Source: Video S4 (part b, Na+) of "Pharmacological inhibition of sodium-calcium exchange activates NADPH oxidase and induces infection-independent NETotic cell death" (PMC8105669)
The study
The authors isolate neutrophils from the blood of healthy human volunteers and test how amiloride and related drugs affect ion levels inside the cells, reactive oxygen species and the release of neutrophil extracellular traps.

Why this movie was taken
It is a comparison treatment for the drug movies. Live neutrophils in a glass-bottom dish were loaded with a calcium dye (Fura Red AM, shown in a separate part) and a sodium dye (CoroNa Green AM). Ionomycin, a calcium ionophore, was added at time 0 (final 1 µM). Green is CoroNa Green, brighter when intracellular sodium rises; blue is Hoechst 33342 in cell nuclei. Single panel. The methods give one image every 20 s; the printed clock (min:s) runs from 00:00 to 03:00. Scale bar 10 µm.

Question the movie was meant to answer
Does the intracellular sodium signal change after ionomycin is added, and if so, when and in which cells?

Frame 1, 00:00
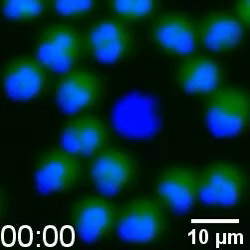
These are human blood neutrophils, short-lived white cells that engulf microbes, make reactive oxygen species and can expel their chromatin as extracellular traps. At rest, a neutrophil's Na⁺/K⁺-ATPase keeps cytosolic sodium far below the level outside, and calcium pumps hold free calcium near 100 nM. Ionomycin, added at this moment, ferries calcium across membranes and also releases stores. Sodium could then follow: sodium–calcium exchange, which can bring in three sodium ions per calcium expelled and is present in neutrophils (PMC7506047), is one route, while Na⁺/H⁺ exchange and calcium-activated cation channels are others. CoroNa Green tests whether this happens here.

The cells look close to rest. Most nuclei are compact and bilobed, trilobed or indented, as expected of intact mature neutrophils. CoroNa Green fills each round cell, including over the nucleus, and is dim and closely matched between cells, consistent with low sodium, although uncalibrated brightness also depends on dye loading. One cell on the right looks stronger only because its nucleus leaves more cytoplasm exposed; its dye level is ordinary. The dye's repeated displacement to the same side of the nuclei may partly be channel misalignment, so I would not read it as polarity.

One central cell differs: its nucleus is swollen, round and intensely Hoechst-stained, with no detectable CoroNa Green. It was probably already dead or leaky, having lost or never retained the dye, so its darkness says nothing about sodium.

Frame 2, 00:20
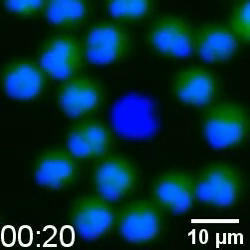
The neutrophils' sodium has not measurably risen 20 s after ionomycin: CoroNa Green stays dim and closely matched between cells, changing by only a few per cent. Calcium has probably not risen either. The companion Fura Red recording of this same field, in which fading means calcium rising, is essentially unchanged at 00:20. Ionomycin usually acts within seconds, so the drug, added in medium to the dish, has probably not yet reached these cells at full strength. The quiet sodium signal is therefore still close to a baseline.

The cells do begin to move. Upper and right-hand cells shift about 2–3 µm, mostly in one shared direction, while the swollen, dye-free cell, one at the left edge and several lower ones barely move. That excludes simple stage drift and fits the start of fluid flow from the addition, with loosely attached cells nudged first; crawling could contribute at this speed. Several nuclei also change outline, probably as lobes rotate or rearrange in mobile cytoplasm. The dye remains mostly on the same side of the nuclei, in moving and still cells alike, which suits channel misalignment.

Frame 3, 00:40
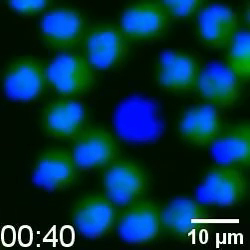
The neutrophils still show no shared sodium rise 40 s after ionomycin: CoroNa Green remains at its starting level in nearly every cell. A cell at the right edge is brighter, but it was already bright as it came into view and it is also bright in the companion Fura Red recording, so heavier dye loading explains it better than sodium entry. Fura Red has faded only slightly in the cells that hold their place, so calcium may just be starting to rise.

The main change is movement. Most upper-right cells shift about 7–10 µm in roughly the same direction, and others enter at the top edge, while the left-edge cell and several lower ones hardly move. That is 20–30 µm per minute, above typical neutrophil crawling, and the shared direction points to fluid pushing weakly attached cells, with better-anchored ones holding on. Changed nuclear profiles, including a newly exposed small lobe, fit cells rolling.

CoroNa Green now lies ahead of the nucleus in these displaced cells, and in the companion recording Fura Red lies further ahead still. Cells being carried between successive exposures would produce exactly this stagger, so it should not be read as a leading edge or polarity.

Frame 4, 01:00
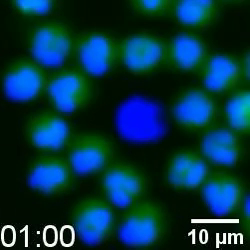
The neutrophils have now received their calcium load, but sodium has not followed. In the companion recording of this same field, Fura Red drops by about 40–50% between 00:40 and 01:00 in the cells that hold their place, meaning calcium has risen in all of them. CoroNa Green in the same cells stays at its starting level. Either little net sodium enters yet, export by Na⁺/K⁺-ATPase keeps pace, or the rise is too small for this dye to show. The bright right-edge cell probably remains in view after moving, but it was already bright in both dyes and is cut off by the edge, so it does not show new sodium entry.

The right-hand and upper cells are now being carried. By the likeliest matching, they travel about 7–12 µm in 20 s in roughly one direction, and the fastest exceed typical neutrophil crawling speeds. Lower-left cells and the swollen, dye-free cell barely shift, presumably because they are better attached or in slower fluid. The calcium rise coming with this surge suggests that the flow delivers the drug. Altered nuclear profiles fit rolling. No nucleus visibly decondenses or releases DNA.

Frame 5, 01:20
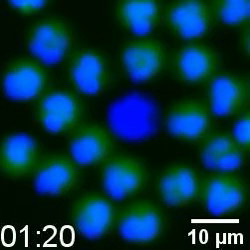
The neutrophils still show no shared sodium rise at 80 s: CoroNa Green stays faint around both the nearly stationary left-edge cell and its more mobile neighbours. Any net sodium load is therefore still too small to resolve, or is being cleared. The strong signal at the right edge is gone, but the nucleus there has a different position and profile and is cut off, so this probably reflects a cell moving or leaving rather than sodium falling.

Movement has slowed. Most upper and right-hand cells travel about 2–5 µm, within the crawling range, while several lower cells shift slightly the opposite way. One uniform current no longer fits; weakening or local flow, crawling and cell contacts could all contribute. One left-side cell probably moves 7–8 µm toward the edge, with its dye now on the advancing side, whereas slower cells keep the usual offset even when it trails. That fits fixed misalignment plus motion between exposures better than polarity.

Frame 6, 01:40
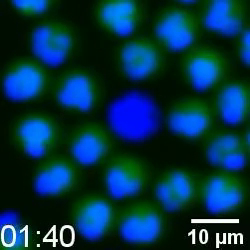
The first individual neutrophils may now be taking up sodium, although the population as a whole is unchanged at 100 s. CoroNa Green rises by about 10–15% over the whole cell in one cell at the upper edge and in another at the upper right, while the other cells hold steady or dim slightly. Fura Red in those two cells does not brighten in the companion recording, so a thicker or better-focused cell is an unlikely cause. This comes some 40 s after the calcium rise, as expected if sodium builds up more slowly than calcium, but the change is still small. One lower-central cell shows slightly more dye beside its nucleus, but its total is unchanged and its nuclear notch has opened there, so this is probably rearranged cytoplasm.

Movement now picks up on the left, where two cells travel about 5 and 7 µm toward the lower left while an adjacent cell stays put. The faster one keeps its large-and-small-lobed nuclear profile, so it appears to translate rather than roll. Upper cells also move leftward by 3–4 µm, but two right-hand cells drift the other way. These diverging paths fit crawling better than one current, although local flow remains possible. The earlier left-edge cell has left its place; the nucleus appearing at lower left could be it, about 15 µm away and too fast for crawling, or a new arrival.

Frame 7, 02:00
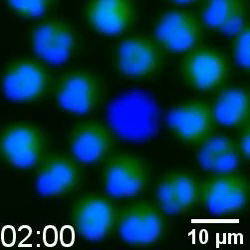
Sodium is probably rising in a few neutrophils two minutes after ionomycin, about one minute after the calcium rise. CoroNa Green in the upper and upper-right cells is now about a quarter above its level at 01:20, and the moving left-hand cell is up by about 15%. The signal rises over the whole cell and Fura Red does not rise with it, so turning nuclei, focus or cell thickness explain this poorly. A stationary bottom cell is only slightly brighter. Other cells that hold their place, including the lower-central one with the dye-filled notch, stay at their starting level, so entry outpaces export only in some.

Movement has mostly subsided. The left-hand cell moves about 4 µm further toward the lower left while its small lobe swings sideways, so it now turns as well as translates; its neighbours barely shift. Crawling or rolling could explain this. The nucleus at lower left has left the view, suggesting a loosely attached cell passing through.

In the cell nearest the upper-right corner, two lobes now appear more separate. This probably reflects reorientation, since the chromatin stays compact. No nucleus visibly swells or releases DNA.

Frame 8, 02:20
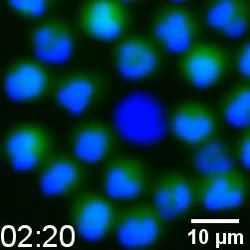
Sodium continues to build in a minority of neutrophils. CoroNa Green strengthens again in the upper cell, now more than half above its level at 01:20, in the upper-right cell and in the left-hand cell that had been moving. All three have risen for at least two consecutive frames, over the nucleus as well as beside it, while Fura Red has not followed in the two strongest, so rolling, rounding or a focus change is an unlikely explanation for those. Two cells that have not moved at all, one at the left and one at the bottom, are also beginning to brighten, by about 15–20%. Lower-central and lower-left cells that hold their place stay faint. A sodium load that outpaces Na⁺/K⁺-ATPase export in some cells before others fits this best.

In the cell right of the swollen nucleus, the nuclear notch turns to face upward and fills with dye, which fits mainly rotation.

The swollen, probably dead cell shifts about 1.5 µm, and two cells to its right move the same way. Since a dead cell cannot crawl, local flow or contact probably pushes it. One lower-right nucleus dims along with its CoroNa Green, as expected if it leaves focus; none visibly releases DNA.

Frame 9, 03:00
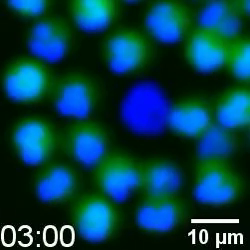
Sodium now appears raised in most of the neutrophils in view, though very unevenly. About 10 of 16 fully visible cells exceed the whole range of CoroNa Green seen at the start. The earlier responders stay bright: the upper, upper-right and left-hand cells all gain further. The sharpest new rise is in the left-edge and bottom cells, which brighten by about a half to two-thirds relative to 01:20 while barely moving or changing nuclear outline, so rolling explains them poorly. The lower-central cell, flat until 02:20, also joins. Several others remain near their starting level.

The first cells brightened about 40 s after calcium rose and many others only after 02:20, so sodium accumulates slowly and at different times in neighbouring cells. Sodium–calcium exchange, Na⁺/H⁺ exchange or cation channels outpacing Na⁺/K⁺-ATPase export are probable routes, which the movie cannot separate. In prostate cancer lines, 1 µM ionomycin also raised sodium, attributed to sodium–calcium exchange (PMC5045488).

Several cells move 2–5 µm in these 40 s, within crawling range. The probably dead cell also shifts about 2 µm, against its right-hand neighbour, so passive pushing or flow continues. No nucleus visibly releases DNA; ionomycin-induced trap release is reported after 30–180 minutes (PMC5423591).

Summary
Neutrophils keep cytosolic sodium low with Na⁺/K⁺-ATPase. The paper's companion Fura Red recording shows the same field: calcium is unchanged at 00:20, may begin to rise at 00:40 and has risen in all the stationary cells followed by 01:00. Sodium follows later. From 00:00 to 01:20, CoroNa Green stayed level. Two cells brightened slightly at 01:40, a third clearly by 02:00 and two stationary cells by 02:20. By 03:00 about 10 of 16 fully visible cells were above the starting range, while neighbours stayed faint. This fits slow, uneven sodium accumulation.

The cells also moved. Between 00:20 and 01:00, upper and right-hand cells travelled together, mostly too fast for crawling, so flow probably carried weakly attached cells and delivered the drug. Later movement was slower and diverging, and could include crawling. The swollen, dye-free cell was probably dead from the start. Other nuclei stayed compact, apart from a few that dimmed or blurred, probably by leaving focus, and none visibly released DNA.

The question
Yes, within this short movie. CoroNa Green rises late and cell by cell. There is no rise before 01:40; the first two cells, at the upper edge and upper right, begin then and climb steadily. The left-hand, left-edge and bottom cells follow from 02:00 to 02:20, and 03:00 gives the widest response. The start is about 40 s after the calcium rise, so the delay after addition partly reflects the drug reaching the cells. The signal is still climbing at the end, so its plateau is unknown.

Rolling, focus or cell thickness explain this poorly, because Fura Red does not rise in the brightening cells followed up to 02:20. In the paper's vehicle recording, no cell followed to 03:00 brightened by more than about a tenth. The calcium rise also supports ionomycin as the treatment. The brightness is uncalibrated and this is one field, so the size of the sodium load and its entry route remain open.

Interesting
1. Neighbouring neutrophils take up sodium unequally and at different times. Unequal calcium is not the obvious reason: Fura Red falls by a similar proportion in early, late and non-responding cells, although a single-wavelength dye may miss differences at high calcium. Pump capacity or transporter activity may differ instead. Confidence is high that the cells diverge, low on the cause. Sodium calibration, ouabain and exchanger inhibitors in tracked cells would separate these.

2. The swollen, round nucleus is present at 00:00, so this ionomycin dose did not produce it. Its cell holds neither dye. It may have died during isolation or begun decondensing its chromatin; a contaminating cell type is also possible. I am confident it lacks retained dye, less so of its history. A membrane-impermeant DNA dye, citrullinated histone H3 and neutrophil elastase staining would help.

3. Attachment varies: some cells are carried 7–12 µm in 20 s while others hold their place, whereas cells followed in the vehicle recording never moved more than about 2 µm between frames. This could reflect differences in integrin-mediated adhesion or local flow. Confidence is high for the movement, moderate that flow drives the early surge, low on why some cells hold. Tracking beads alongside cells, and β2-integrin or actin inhibitors, would distinguish flow from crawling.

